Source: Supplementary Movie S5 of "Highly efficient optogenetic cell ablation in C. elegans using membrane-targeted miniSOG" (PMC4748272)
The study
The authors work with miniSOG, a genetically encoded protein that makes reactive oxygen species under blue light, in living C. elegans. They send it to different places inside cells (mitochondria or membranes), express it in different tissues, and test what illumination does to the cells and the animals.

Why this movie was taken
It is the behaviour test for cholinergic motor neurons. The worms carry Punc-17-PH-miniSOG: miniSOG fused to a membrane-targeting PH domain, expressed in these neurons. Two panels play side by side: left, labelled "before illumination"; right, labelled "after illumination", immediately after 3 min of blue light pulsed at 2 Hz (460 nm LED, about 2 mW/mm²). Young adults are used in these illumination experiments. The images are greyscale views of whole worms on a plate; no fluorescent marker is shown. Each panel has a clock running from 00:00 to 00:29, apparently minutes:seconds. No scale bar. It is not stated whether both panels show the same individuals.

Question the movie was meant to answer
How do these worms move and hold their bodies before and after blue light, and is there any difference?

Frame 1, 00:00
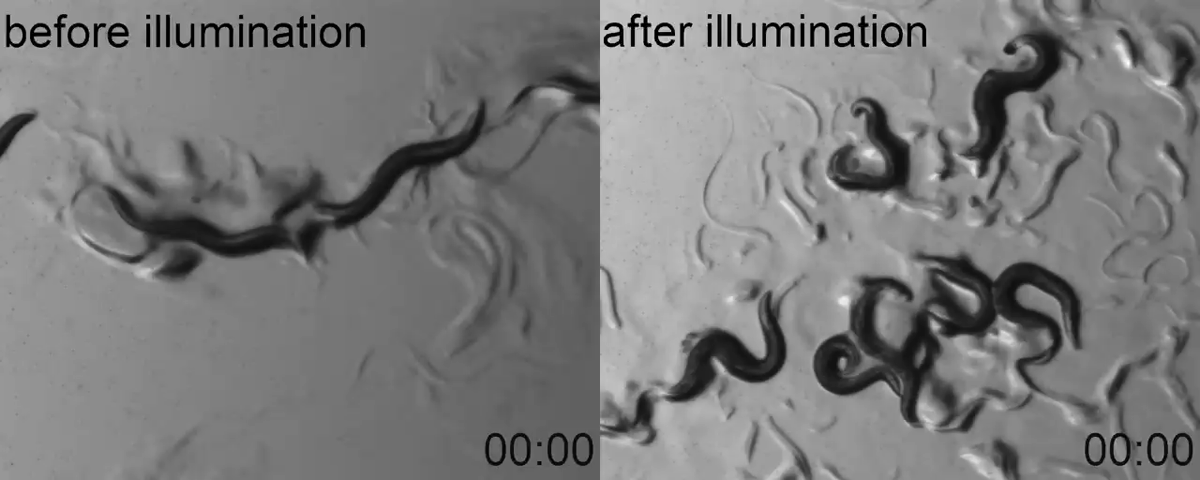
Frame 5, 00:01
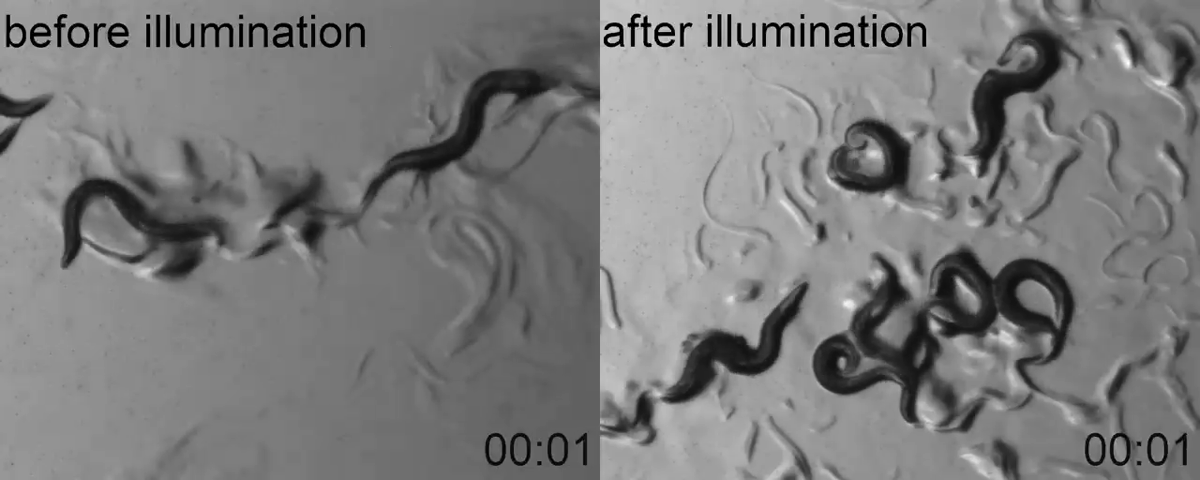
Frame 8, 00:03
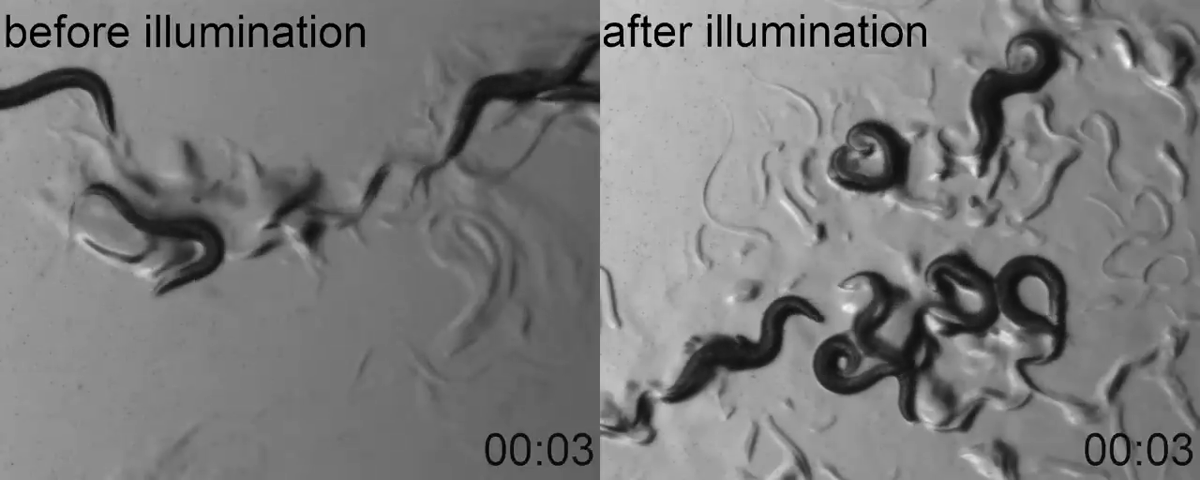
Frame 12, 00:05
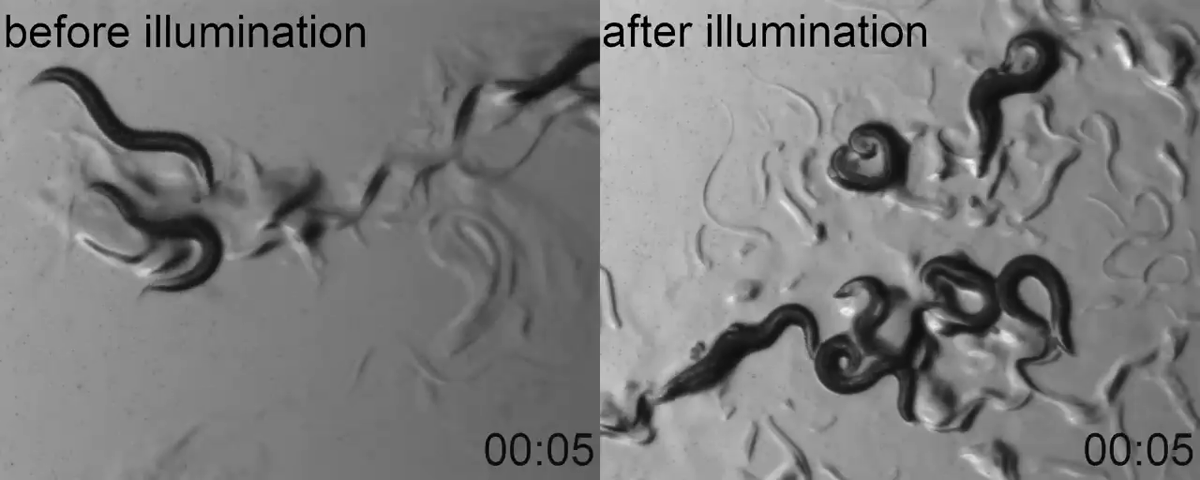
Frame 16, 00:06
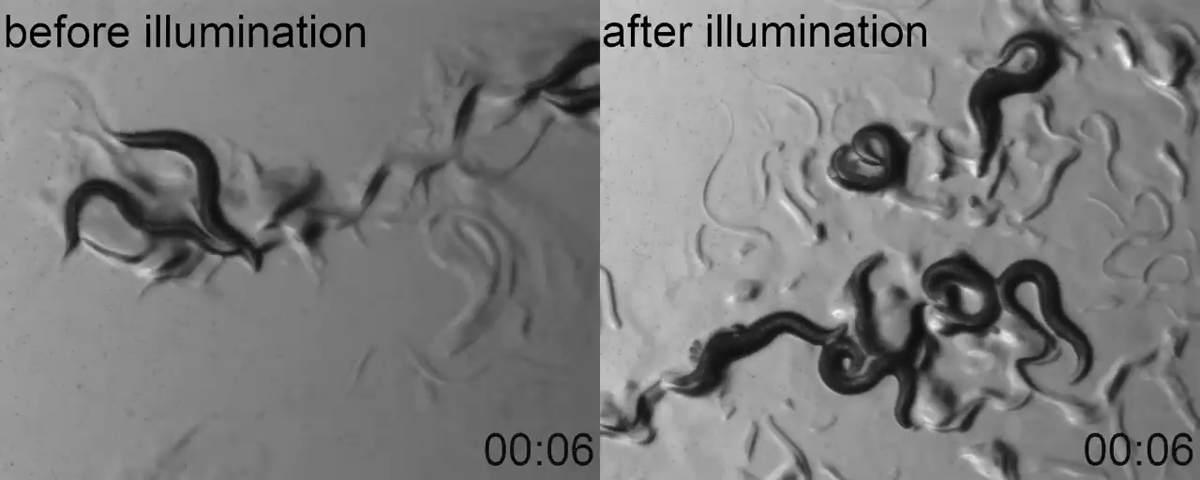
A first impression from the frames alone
Bending rhythm may survive but slowed: the free end alternates sides about every 10 s without launching a travelling wave. Read across the whole movie, this end does not thrash at random. It hooks toward one side at about 00:00, 00:08-00:12, 00:19-00:22 and 00:28-00:29. It hooks toward the other side at about 00:02-00:05, 00:14-00:16 and 00:24-00:25, and passes upright between them. A full cycle takes roughly 9-11 s, whereas leading ends before illumination swing from side to side within a few seconds. The base of the limb hardly moves. The notes treat these as separate local bends. A slow, large, two-sided alternation would mean that local rhythm generation and dorsoventral switching persist, while frequency and coupling to the rest of the body fail. Weak or slowly recovering cholinergic drive is one possible cause (inference). Entanglement, which adds mechanical load and hides part of the body, is another. At 00:22-00:24 overlap prevents certainty that the same end is being followed.

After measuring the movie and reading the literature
Tangled treated worm's free end sways slowly
One of five followable worms filmed just after light damage to its cholinergic motor neurons seemed to swing its free end left and right every 10-12 seconds, but only one full swing is surely the same animal, untreated worms in the film can sway in the same way about twice as fast, and later papers already show that head swinging survives such damage.

The first reader saw a tangled worm, its cholinergic motor neurons damaged by light, swing its free end from side to side about every 10 s, and suggested a surviving but slowed bending rhythm. The tests this needs, isolated treated worms filmed for minutes, treated worms without miniSOG, and muscle imaging, cannot be run from this movie.

What is seen: the end swings. By hand, its tip crosses the midline leftward at 1.8, 13.7 and 23.9 s and rightward at 6.4, 17.4 and 27.0 s, intervals of 9.7-11.9 s. The picture is steady to 0.1 px. But only the first full cycle certainly belongs to one animal. From frame 15 another worm's head enters; two tips appear at frames 28-31, 39-45 and 60-66, and both vanish at 46-50. The posture sequence repeats, so one animal is more likely than not. Automated measures of this end did not confirm the period.

Counting narrows the claim. Of five treated worms with an end that can be followed, one shows this 10-12 s swing. Two others, which crawl, bend at about 6-7 s by eye, and two are slow or one-sided. An untreated worm, held in place, swings its end about a fixed base every 4.4-6.6 s. So swinging in place is not caused by treatment, and any slowing is about two-fold, one worm against one. Four other movies give no repeat and none uses this strain.

The cause is untested. Residual local bending in a partly impaired worm fits, since about 45% of animals are still not uncoordinated after 3 min of light. Mechanical load fits almost as well, since the slow worm is the entangled one. The movie does not show head or tail, dorsal or ventral, or whether waves travel along the hidden body.

The source paper reports coiling, uncoordination, slower crawling and neuron loss; Figs 2, 5, 6 and S3, S4, S6 contain no bending frequency. The general biology is in later print: Gao 2018 found head oscillations persisting after miniSOG removal of motor neurons or premotor interneurons, and Fouad 2018 found that uncoupling head from body, or a viscoelastic medium, slows the head. What remains new is at most an early slowing in a single worm, and I give that little weight.

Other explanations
1. Mixed identity: at least one later hook belongs to the intruding worm. For: two tips at frames 28-31, 39-45, 60-66 and a hidden gap at 46-50. Against: posture sequence recurs and was present before the intruder arrived. About 30%.
2. Load or entanglement alone slows a normally driven end. For: it lies in a pile; illuminated worms free to crawl bend faster, about 6-7 s; Fouad 2018 reports load-dependent frequency and a slower head in viscoelastic fluid. Against: the anchored control, overlapped at times, still swings at 4.4-6.6 s, though it was less entangled. About 30%.
3. Irregular head-casting, no true rhythm: about 2.5 apparent cycles cannot prove periodicity. About 25%.
4. Compression, ghosting, drift or clock artefact. For: ghosts at frames 1-5, brightness dips. Against: background shift at most 0.1 px, tip moves about 70 px over many sharp frames. Under 3%.
These overlap, so they do not sum to one.

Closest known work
Nearest, PMC5780044 (Gao 2018, opened): after miniSOG ablation of premotor interneurons or A/B/D motor neurons, head oscillations persist but fail to propagate, or pull a non-bending body. Same: local alternation surviving with failed coupling. Differs: quantified isolated animals after cell loss; no 10 s period in passages read.
PMC5780042 (Fouad 2018, opened): inhibiting neck cholinergic or B-type neurons or muscle, or PH-miniSOG muscle lesion citing this source paper, uncouples head and tail; uncoupling slows the head, as does viscoelastic load. Differs: regional perturbation.
PMC6173582 (opened): PH-miniSOG ablation of AS neurons gives slower, irregular, distorted waves; no such slow limb alternation in passages read.
PMC8560089, PMC7986531: abstracts in search only, not opened.
Left as new: at most the time scale within minutes of whole-class cholinergic damage, from one worm.

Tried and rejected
Automated limb left/right index and PCA as independent period measures: failed through contamination and shape drift. A shared 10 s period among illuminated worms: not found; about 6-7 s in two crawling ones, by eye, slow or one-sided in two others. Drift as cause: rejected, at most 0.1 px. S6 as replication: one-sided, PCA window-limited near 39 s. Propagation kymograph: not possible, body hidden. Search for unc-17 mutants with slow head bending: nothing direct.

